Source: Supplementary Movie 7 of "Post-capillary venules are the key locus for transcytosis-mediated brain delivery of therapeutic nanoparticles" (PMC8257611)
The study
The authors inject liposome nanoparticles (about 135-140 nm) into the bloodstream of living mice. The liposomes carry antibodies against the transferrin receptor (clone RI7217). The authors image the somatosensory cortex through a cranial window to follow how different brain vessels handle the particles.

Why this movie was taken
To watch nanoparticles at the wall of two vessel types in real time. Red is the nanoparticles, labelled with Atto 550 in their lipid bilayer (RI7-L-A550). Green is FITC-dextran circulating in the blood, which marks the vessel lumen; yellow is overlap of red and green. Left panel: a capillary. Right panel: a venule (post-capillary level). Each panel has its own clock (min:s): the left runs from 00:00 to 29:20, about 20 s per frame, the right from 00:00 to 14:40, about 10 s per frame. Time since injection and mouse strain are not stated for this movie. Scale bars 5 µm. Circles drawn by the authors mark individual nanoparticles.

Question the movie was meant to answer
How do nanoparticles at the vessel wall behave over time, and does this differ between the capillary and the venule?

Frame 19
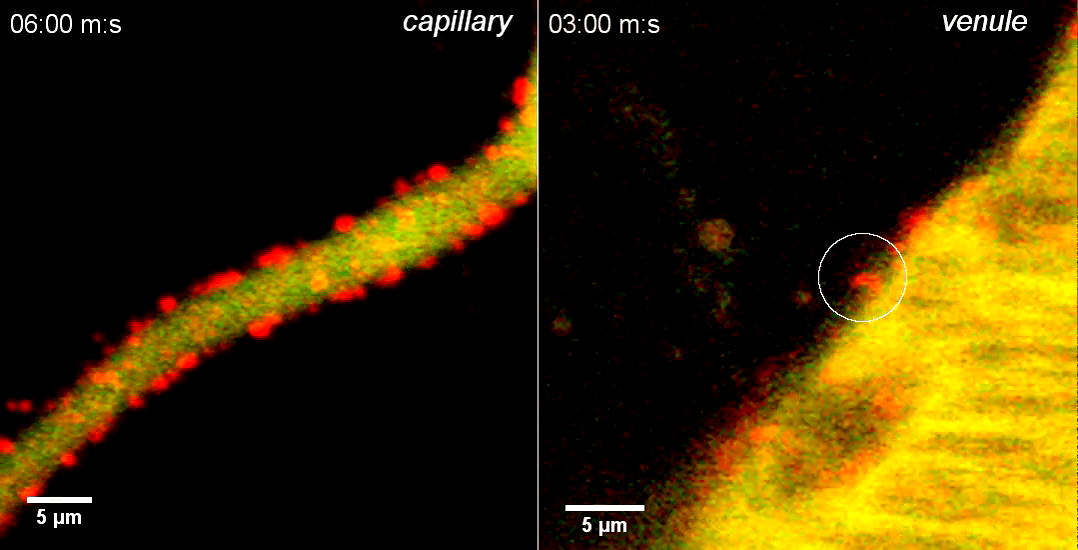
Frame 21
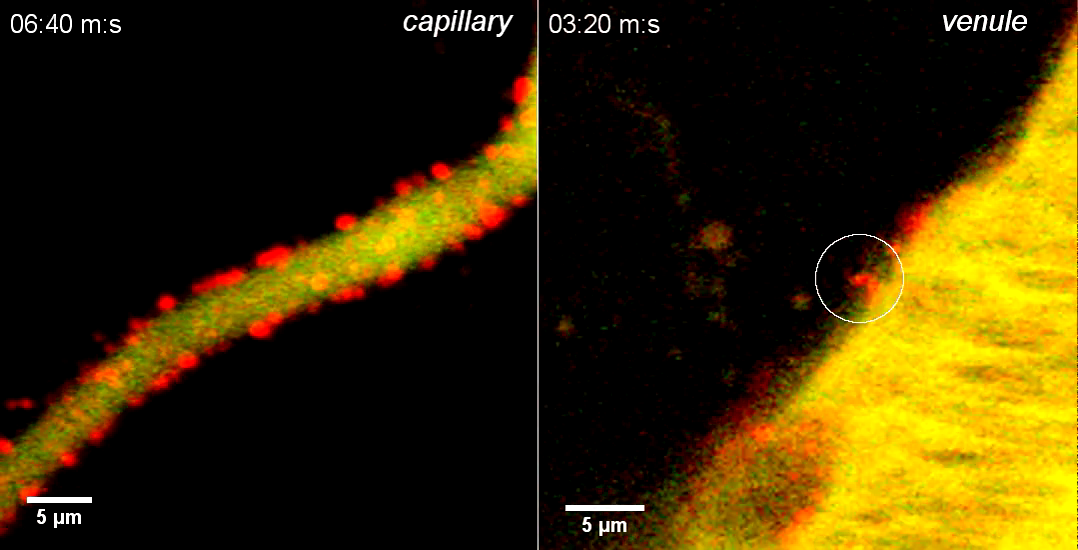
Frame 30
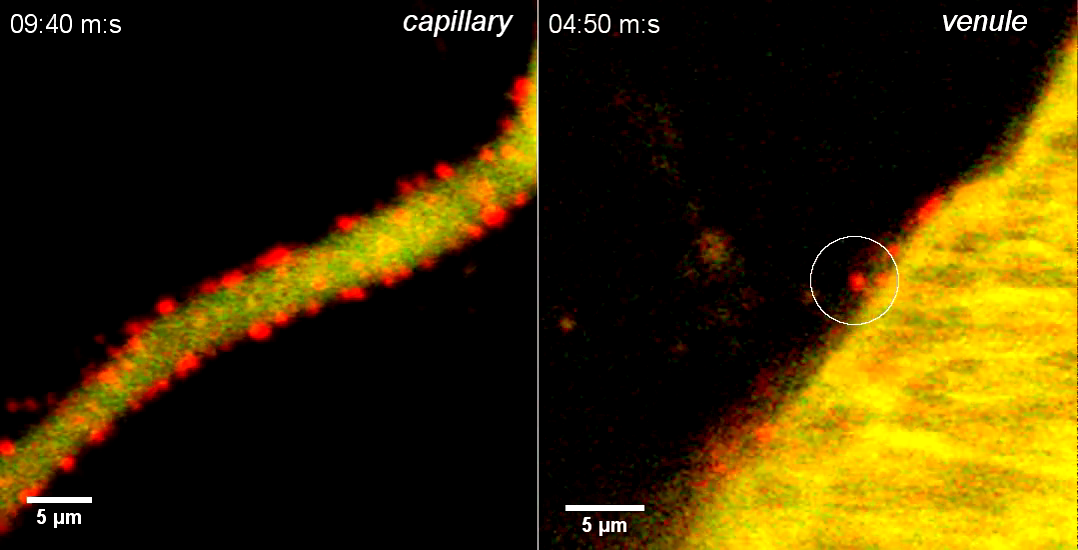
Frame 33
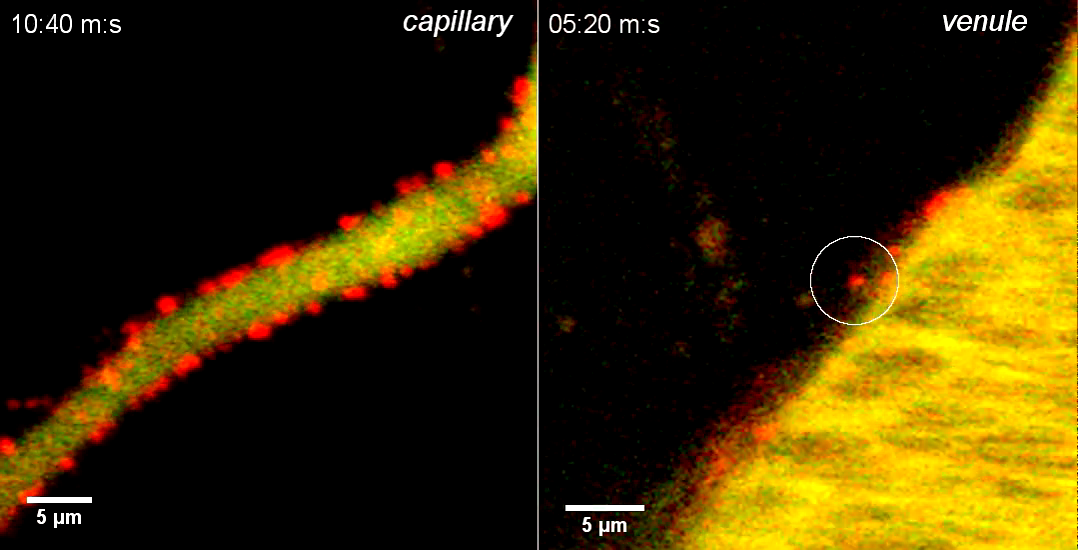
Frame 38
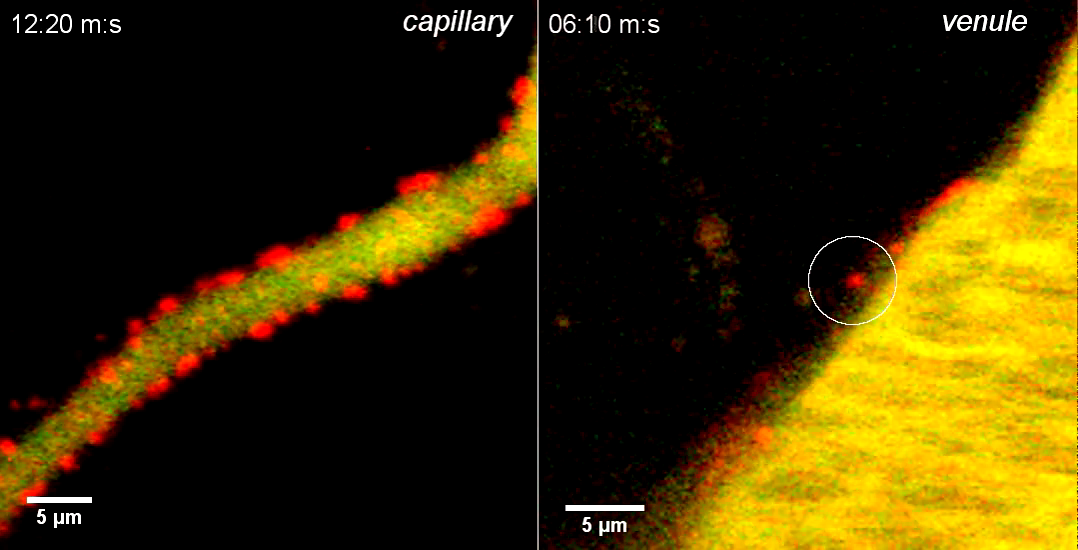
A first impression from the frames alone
Two liposome spots held in turn at nearly the same place outside the venular lumen. Seen: the first circled Atto 550 spot pauses just beyond the dextran edge until about 07:00, then leaves. The place shows no comparable compact spot for roughly five minutes. From 13:00 a second spot appears there, and by 14:20-14:40 it lies within roughly 0.5-0.7 µm of the first spot's resting place (estimated by eye from the contact sheet). Inference: the venular wall may have a preferred holding or exit site, such as an endothelial junction border, a perinuclear sorting compartment, a basement-membrane gap or a perivascular cell contact, rather than handling particles uniformly along its length. Two events could coincide by chance. The second spot could also be the first particle returning from another depth, or the site could simply be where the wall's tilt makes abluminal particles visible.

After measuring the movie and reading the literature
Two nanoparticles reach one spot outside a venule
In one brain venule of a living mouse, a second drug-carrying particle moved to about half a micrometre from where an earlier one had paused just outside the blood column; the authors already say it takes a similar route, and one such pair cannot show a special exit site.

What would decide this finding was not available: there is no marker for nuclei, junctions or pericytes, no z-stack, and only one pair of particles in one venule. The one clustering test that could be run came out against a hotspot of visits: of 38 linked tracks, 6 pass the site, while ten windows along the crowded wall have 3 to 7 each.

The observation itself is largely real. A liposome spot rests about 1.5 µm outside the dextran edge for roughly four minutes (frames 18-43), then slides mainly along the wall and is lost by frame 48. From frame 79 a second spot appears, and in the last four frames its centre is 0.58 µm from the first resting point, or 0.4-0.8 µm after correction with reference particles. It was still moving until then, so only the first is shown to be held. Between the two, a particle within the wall reached the same along-wall position and turned back, as had a companion of the first. What stands out is only that two of the three tracks spending at least three frames clearly outside the edge do so near this place.

The wall on one side carries many particles and the next stretch few, and planted spots show that this is not mainly poor detection. Supply from the crowded side therefore makes a second arrival less surprising. The limit is not strict: early in the movie two short tracks lie beyond it. A link to an endothelial nucleus is inference, drawn from the paper's perinuclear distribution in venules; its lack of clustering at cell boundaries weakens a junction explanation.

Whether either spot has left the endothelium is also uncertain. Both sit near the outer limit of a dim dextran skirt wider here than further along, an autofluorescent object shifts during the movie, and one reference particle dims late. Against a purely optical effect, the other reference stays bright, and particles in one Movie 4 panel lay no more than about 0.5 µm beyond the lumen edge. The same particle returning from another depth is not excluded.

The authors report the central fact: their caption calls the second spot 'a subsequent nanoparticle entering a similar route', and Fig. 6b shows the first departure. No fair repeat exists in the four other movies opened. Repeated exit at fixed sites is known for neutrophils. One pair, selected after the fact, does not extend it to nanoparticles.

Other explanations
1. Chance, about 0.2. Uniform arrival within 0.5 µm over about 24 µm of wall gives about 4%; over the 10 µm crowded stretch about 10% (arithmetic, one pair chosen after the fact). For: visit counts at the site are ordinary (6 against 3-7).
2. Specialised exit or holding site (basement-membrane gap, pericyte or macrophage contact), about 0.12. For: both long-outside tracks near s=7.7; a 4-minute pause; two weak flickers at the site in the gap. Against: one departure only; two tracks turned back; visits not enriched. A junction is disfavoured by the paper's report of no clustering at cell boundaries (Fig. 5l).
3. Optical tilt or focus, about 0.1 alone, likely contributor. For: the dim dextran skirt is about 1.0-1.2 µm wide at the site against about 0.5 µm at s=12-16 µm; the spots sit near its outer limit; an autofluorescent object shifts about 100 px; the s=11 reference particle dims late (red 171, found in 4 of the last 7 frames). Against: the s=-3.8 reference stays bright and within a few pixels.
4. Same particle returning from another depth, about 0.08; not excluded. The second spot appears at s=8.5 µm, on the opposite side from where the first was lost.
Spliced or duplicated frames: not seen, consecutive frames all differ.

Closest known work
PMC8257611 (source; opened in passages) is nearest: same event, and its caption states the similar route. Left as new: the measured separation, the two turned-back tracks and the visit count, all from one venule. PMC6456621 (opened): neutrophils leave inflamed cremaster venules repeatedly at 'hotspots', one or two per 100 µm; same idea of repeated exit at fixed sites, but cells, inflammation, and at least three per site. PMC12260585 (opened at search words): VAMP3/syntaxin 4 in basolateral fusion of transferrin-receptor vesicles; no exit-site map in the passages read. PMC9672103 and PMC12510203: abstracts only, on neutrophil hotspots near mast cells and on LDL transcytosis.

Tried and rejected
First spot detector wrongly filtered across time and missed the visible spots; discarded, redone frame by frame. Free tracking jumped to wall particles in the gap, so the gap was judged by spot score at a fixed position against other positions. Red detections near s=4 µm after frame 50 coincide with a static autofluorescent spot. Poor visibility as the reason for the sparse stretch: rejected by planted spots. My own earlier reading of the site as a turning point at a sharp boundary was weakened: early tracks lie beyond it, and visits there are no more frequent than elsewhere.

